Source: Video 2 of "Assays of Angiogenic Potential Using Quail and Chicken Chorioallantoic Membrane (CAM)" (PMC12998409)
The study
A methods paper describing how to test whether a material (such as conditioned medium, extracellular vesicles or a bioscaffold) affects blood vessel growth, by placing it on the chorioallantoic membrane of quail or chicken embryos kept in their shells, then collecting the membrane for histology, immunostaining and electron microscopy.

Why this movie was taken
It illustrates the chicken embryo at day 10 of the protocol; a companion video shows day 3. Eggs are incubated at 37.5°C, the top of the shell is cut away on day 3 after some albumen is removed, and the opening is sealed with plastic wrap between observations. In the protocol, stimuli are applied on day 7, on filter paper squares (1 × 1 cm for chicken); the caption does not say whether this egg was treated. Single colour view into one opened egg, with no fluorescent marker or stain mentioned. Camera, frame interval and scale are not stated, and no clock or scale bar is visible in the first and last frames.

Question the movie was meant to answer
What do a day-10 chicken embryo and its membrane look like through the opened shell, and is any movement visible?

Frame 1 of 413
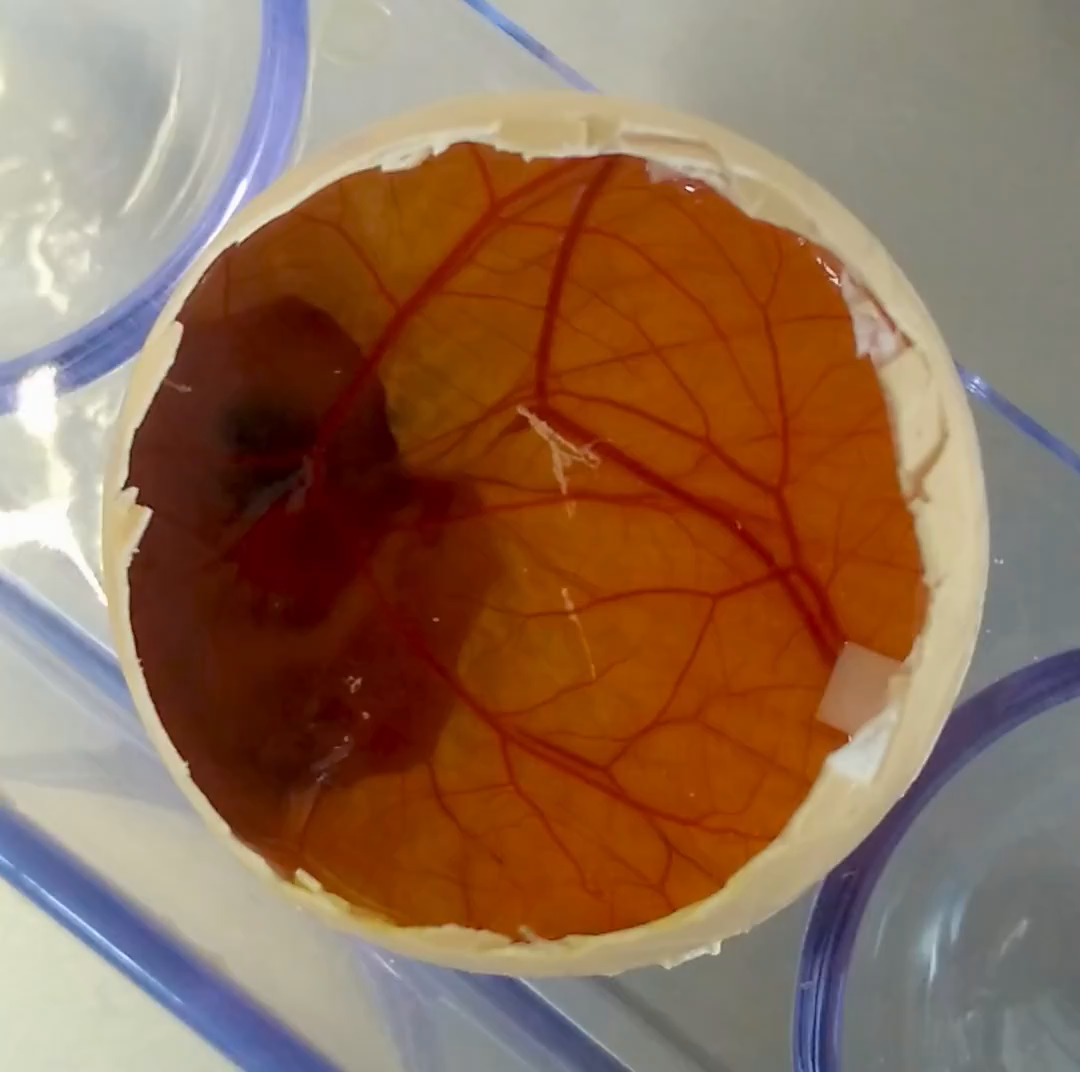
The chick embryo lies at one side of the opened egg, beneath the chorioallantoic membrane (CAM), its outer respiratory organ. The CAM forms when the mesoderm of the chorion and allantois fuses. The heart pumps blood through allantoic arteries into a dense capillary bed just under the surface, where it takes up oxygen before returning by the allantoic vein. Because this network is still growing at day 10 and is easily reached, the wider study uses it to test whether materials alter vessel growth. This movie instead asks what the living embryo looks like and whether it moves.

Here the circulation is well established. Haemoglobin makes the vessels visible without stain: large trunks converge on the embryo and branch into progressively finer vessels across the membrane, with yolk probably giving the golden background. The capillaries themselves are not resolved, and a still frame cannot separate arteries from veins or prove flow. The embryo is a broad, dark body; its darkest patch is probably the pigmented eye. The deep red area beside it could be a blood-rich organ, converging vessels or pooled blood. A small pale square rests near the shell edge, but it looks smaller than the protocol's 1 cm paper, so treatment remains uncertain.

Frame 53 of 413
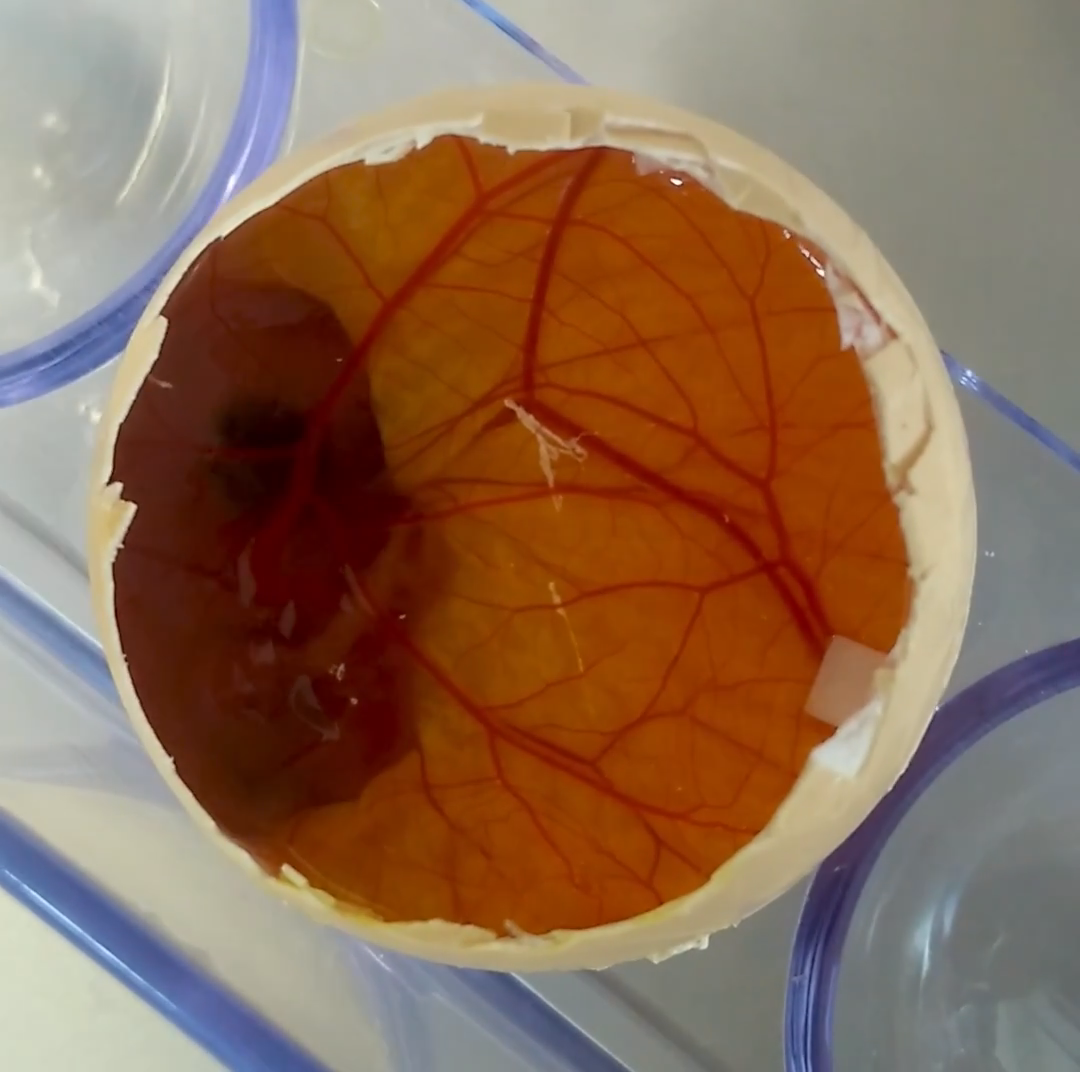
The embryo is alive and moving beneath its membrane. Its body shifts toward the shell while the CAM's vessel pattern over the yolk keeps its layout. The bulging middle of the body draws back, mostly in the second half of the interval, uncovering more of the background. The head lobe pushes outward along the shell until about frame 35 and then comes back. The darkest patch makes the same excursion, becoming rounder on the way out and ending about where it began or slightly nearer the trunk. That shared motion supports its reading as a pigmented eye in a moving head.

In other chick embryos of about this age, spinal motor circuits fire in spontaneous episodes separated by quiet (PMC1855078). In birds the amnion also contracts rhythmically by itself (PMC9574641), which could rock the embryo in its fluid. Either or both could be acting here. Camera drift carries egg and dishes together, so it cannot explain this relative motion.

The CAM over the body moves too: small flecks on it follow the trunk edge toward the shell by about 3% of the opening's width, while points over the yolk barely move. The deep red area now partly resolves into a trunk and branches, so converging vessels make up part of it. Blood flow itself is still not resolved.

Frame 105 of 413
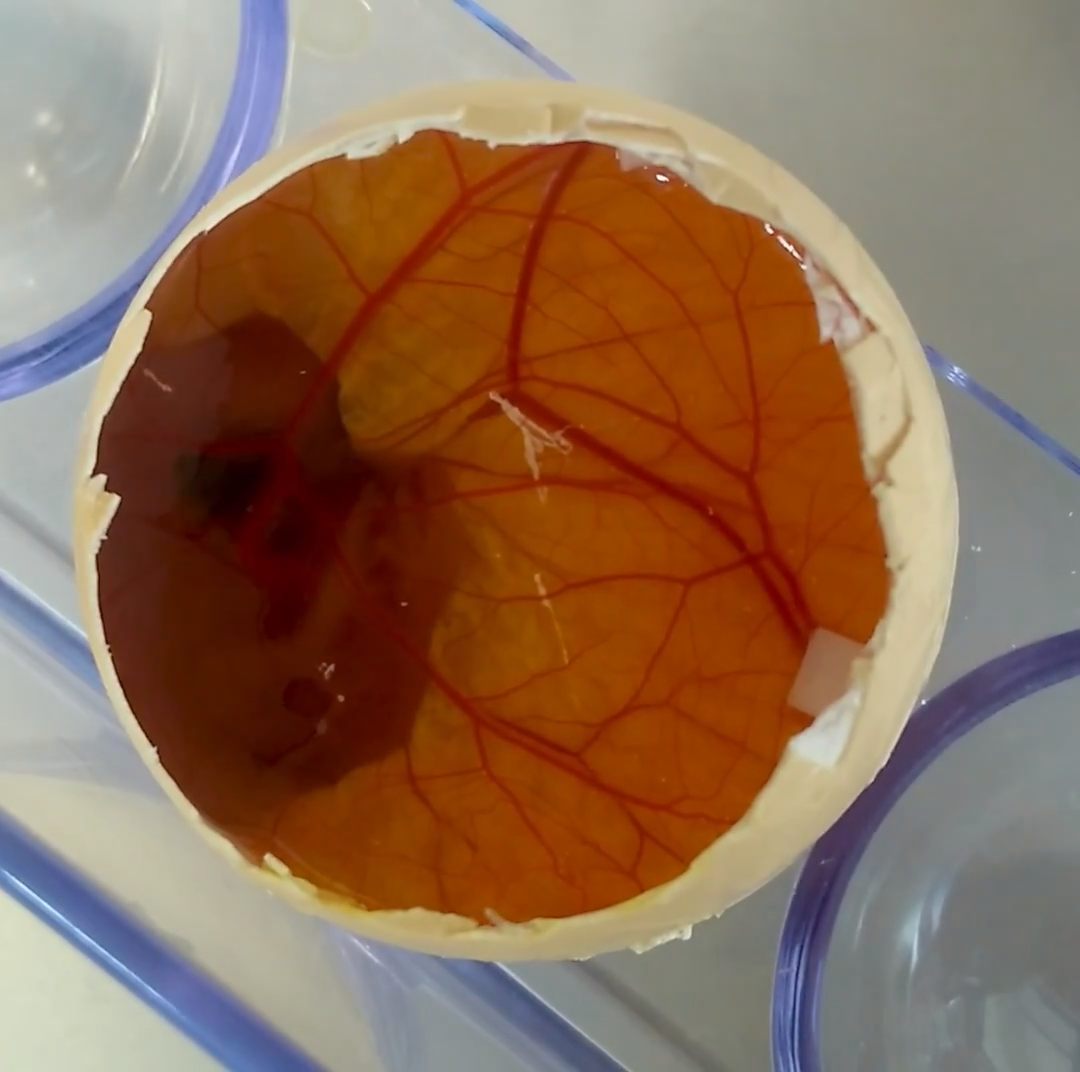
The embryo reverses part of its previous movement and changes posture. The middle of its body swings back out over the yolk, while the lobe carrying the dark patch draws inward, deepening the notch between them. Most of this happens in the first half of the interval, and the new posture is then largely held. The dark patch travels with its lobe and slides beneath the CAM vessels, which fits an eye in a turning head lying deeper than the membrane.

Opposite movements of the two regions argue against simple sideways drift. Active bending of neck or trunk would explain them, but an irregular body rolled by amniotic contractions could show a similar outline, so the driver remains open. Inside the trunk edge, a pale-rimmed loop opens into narrow pale bands with tips pointing toward the head, probably a folded limb turned into view. In other chick embryos, muscle-driven movement helps shape joints such as the knee (PMC3046254).

Out over the yolk, the CAM's branching pattern stays fixed, while the membrane over the trunk is carried back outward with the body. The embryo thus moves without visibly disrupting its respiratory vessels. No new vessel growth or blood flow can be made out.

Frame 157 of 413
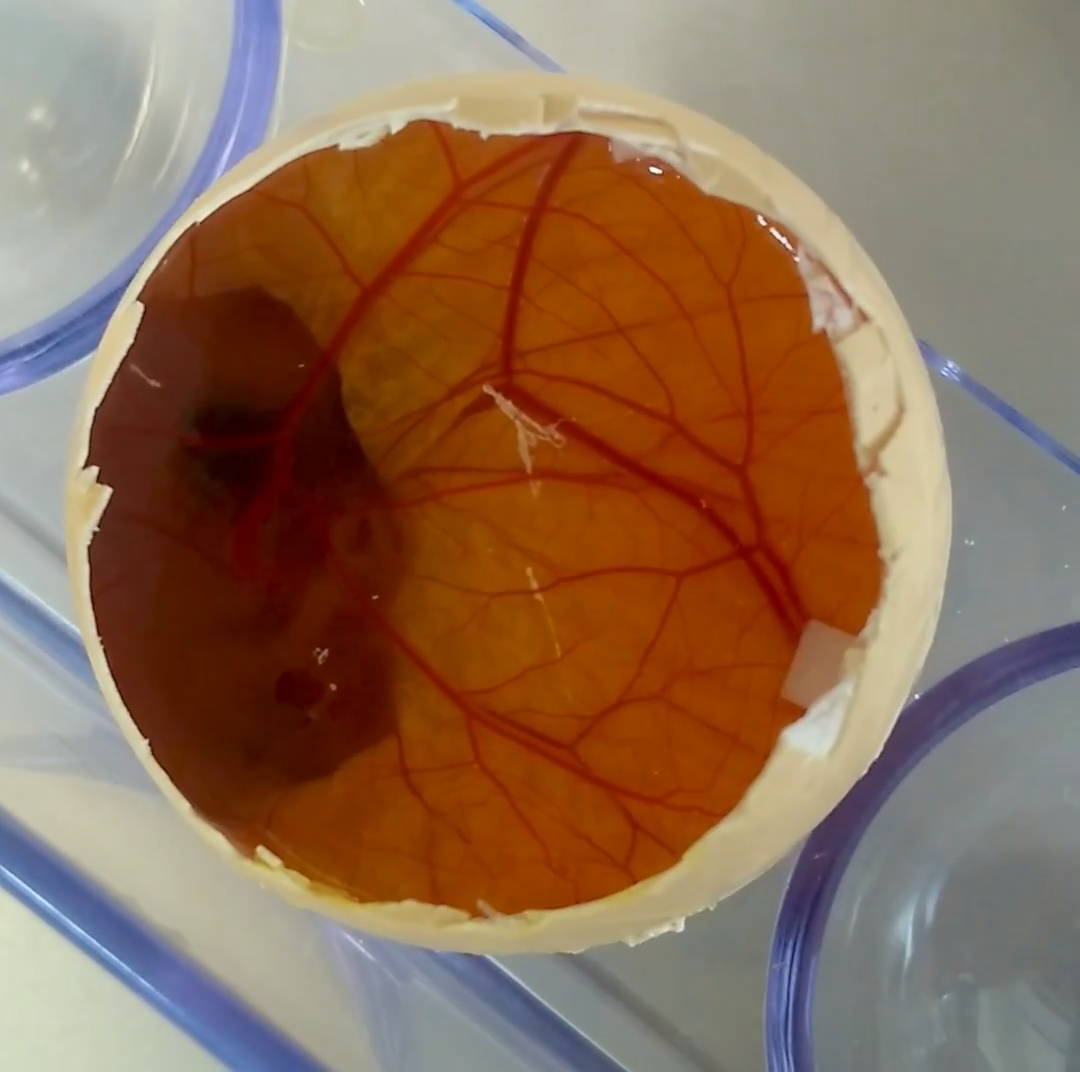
The embryo's trunk swings back again, so the motion is a repeated to-and-fro rather than a lasting change of position. The middle of the body withdraws toward the shell, uncovering yolk, mostly in the first half of the interval, and then nearly holds. Meanwhile the head lobe shifts more gradually away from the trunk, carrying the presumed eye beneath a CAM branch it previously lay beside, and the notch between the lobes opens out. This reverses the last posture, as if a bend had relaxed. Amniotic rocking or alternating bouts of muscle activity could both produce such a cycle.

The finger-like pale tips at the trunk's edge withdraw, leaving a compact, pale-rimmed loop that stands out more clearly against the yolk, as a folded limb drawn in would. Part of the deep red area fades as the body moves, most clearly toward the trunk edge, so it probably includes blood-filled structures below the CAM as well as surface vessels. The CAM over the trunk is drawn in with the body, while over the yolk its vessels keep their pattern.

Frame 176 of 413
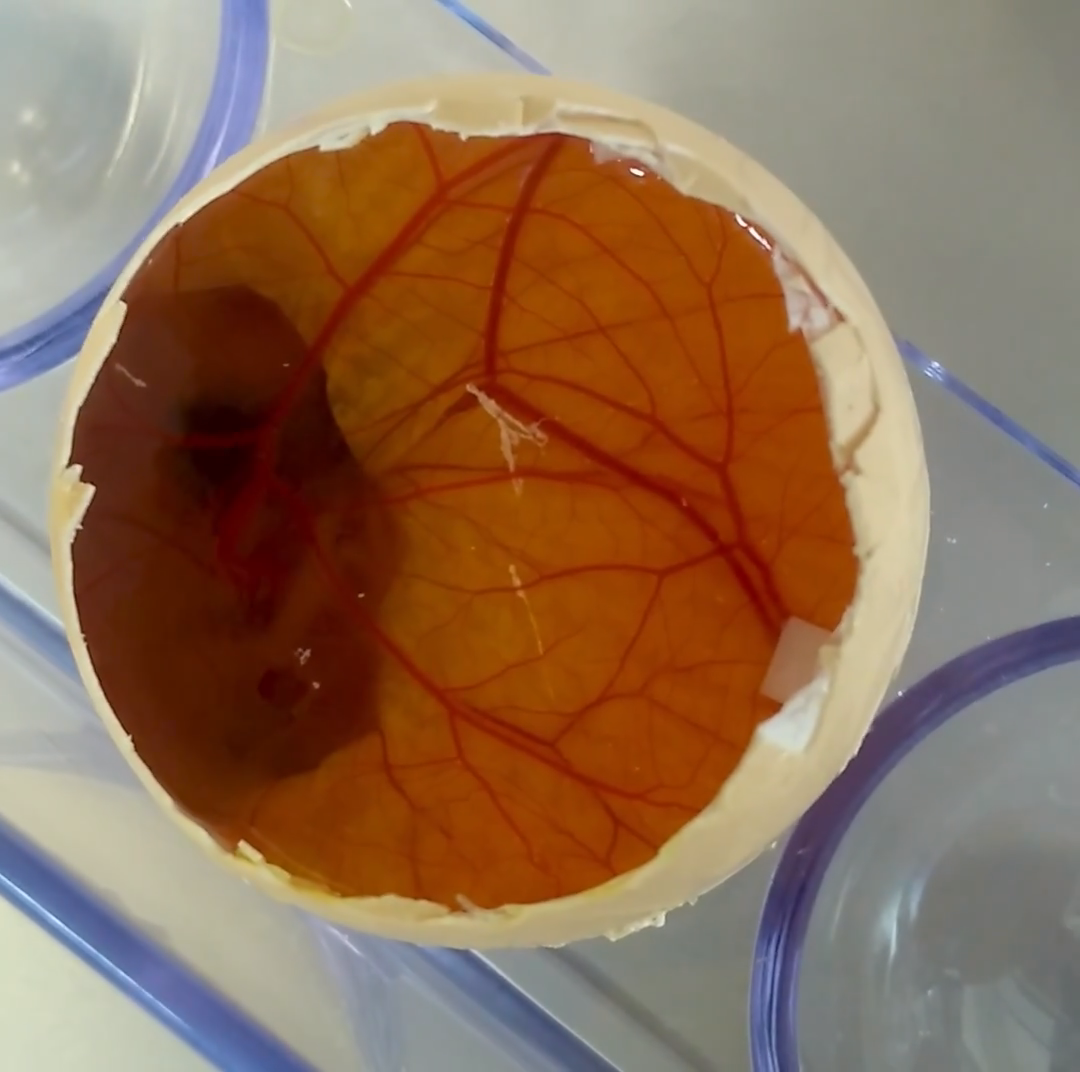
The embryo largely holds its posture, so this is a quieter spell between the larger swings. Once the shared drift of egg and dishes is discounted, the trunk edge has hardly moved and the presumed eye has shifted only slightly. Such a pause would suit spontaneous spinal motor activity, which in other chick embryos comes in episodes separated by quiet (PMC1855078). It does not exclude amniotic contraction, which is rhythmic in birds (PMC9574641) and would also leave the body still between squeezes.

Small changes continue in the deep red region. It recedes farther from the trunk edge, and a vessel trunk that had been hard to follow over the body can now be traced inward to the converging vessels. The body has probably rolled or sunk slightly, changing the backdrop behind that vessel; refilling with blood is possible but cannot be shown. The pale-rimmed loop at the trunk's edge persists through the interval, blurring only briefly at its end, which fits a limb held folded while the embryo rests. Over the yolk, the CAM's branches keep their layout.

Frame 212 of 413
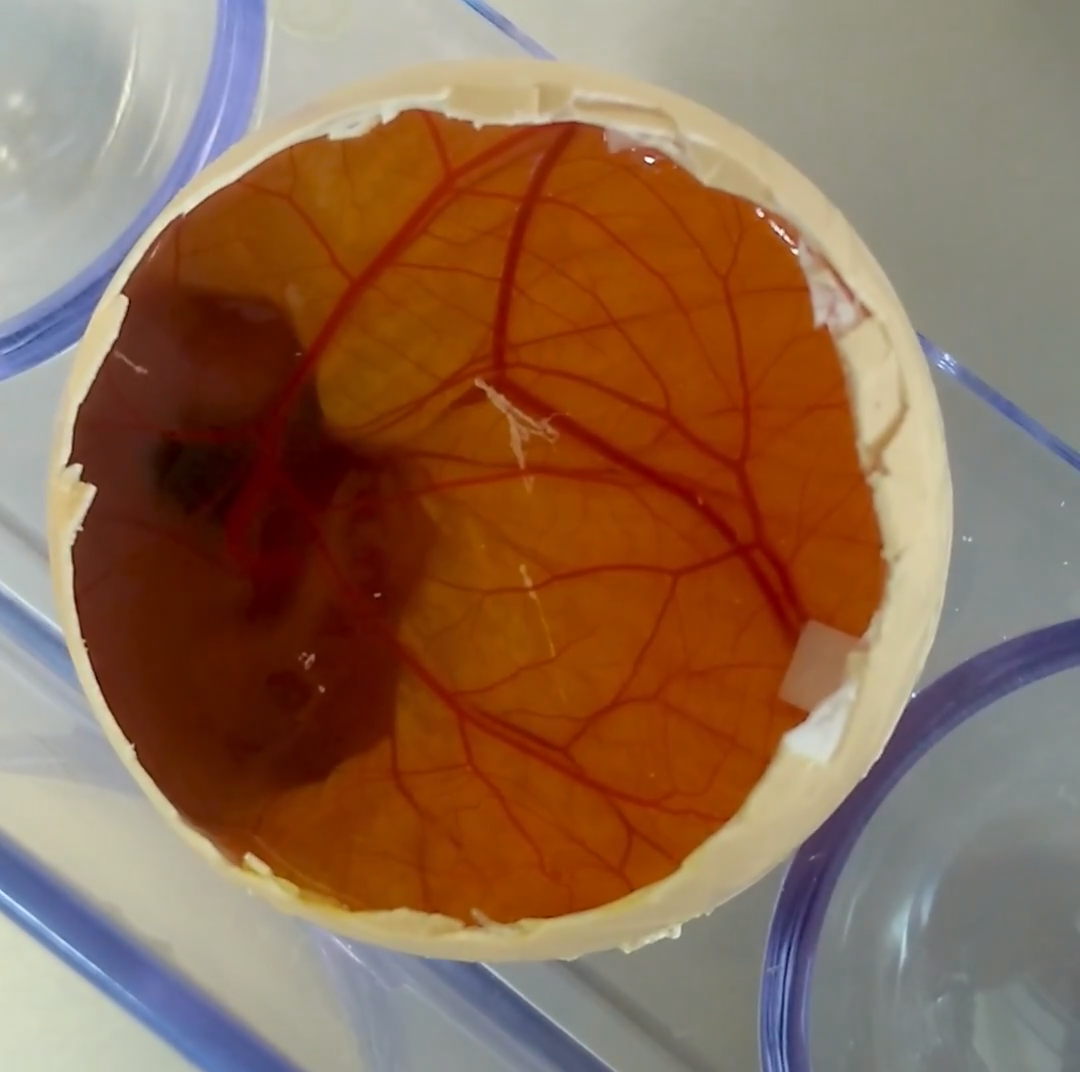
The embryo leaves its quiet spell and swings again, with trunk and head eventually moving in opposite directions. At first the changes are slow: the head lobe still creeps outward until about frame 194 while the trunk edge begins to ease out. Then the trunk bulges farther over the yolk while the head lobe draws back toward the shell and trunk, deepening the notch between them. The presumed eye shifts beneath the CAM vessels, toward the shell and the trunk. The whole egg appears slightly enlarged, but that cannot produce opposed movements.

This resembles the earlier bent posture, so the embryo seems to alternate between recurring positions. Renewed bending of neck or trunk fits well, though amniotic contraction rolling a flexible body remains possible.

The pale-rimmed loop, still inside the trunk edge, is carried outward with it and lengthens into bands pointing toward the head, supporting a mobile limb rather than part of the CAM. Deep red tissue spreads back toward the trunk edge, and the vessel crossing the body loses a little contrast there, probably because darker tissue lies behind it again. Over the yolk, the CAM vessels keep their layout.

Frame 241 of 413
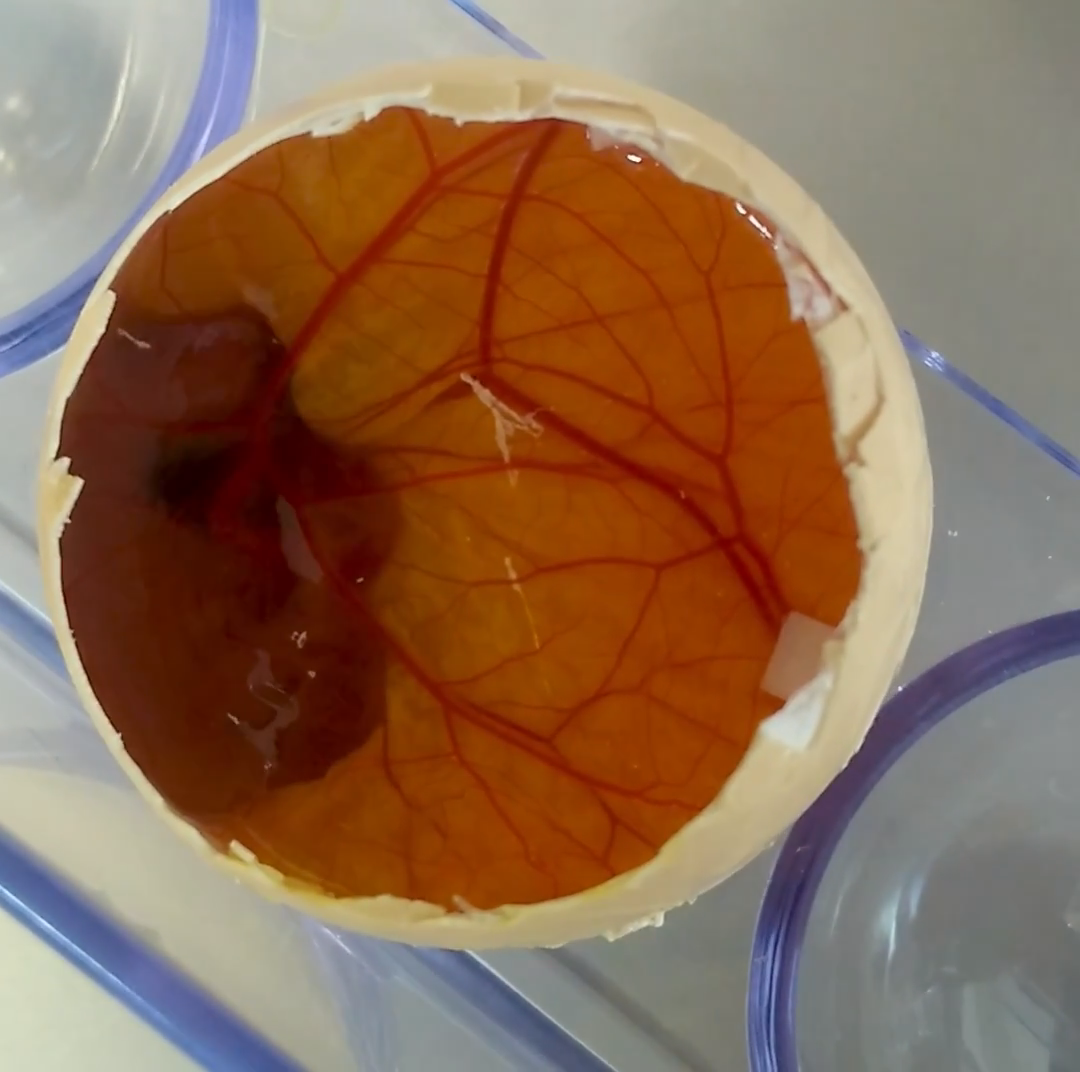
The embryo swings back again: the middle of its trunk withdraws toward the shell, mainly in the second half of the interval, after the bent posture was held. The outer edge of the head lobe draws in toward the trunk somewhat earlier, while the presumed eye shifts only slightly. As the middle pulls back, the far end of the body pushes outward over the yolk. These opposed changes fit flexing or rolling better than whole-body drift, but muscle activity and amniotic contraction remain possible drivers.

The CAM deforms with the movement. Surface flecks over the head lobe and lower trunk are drawn toward the head end, and fresh glints open over the body, showing that the moving embryo tilts or wrinkles the moist surface above it; the vessels' layout over the yolk is nonetheless kept.

The pale-rimmed loop and its bands largely fade from view beneath the CAM, as a limb turned away or drawn deeper would. The vessel trunk and its side branch become distinct over the body and can be traced to their junction, so the earlier fading probably reflected changing tissue behind them, though altered filling cannot be excluded.

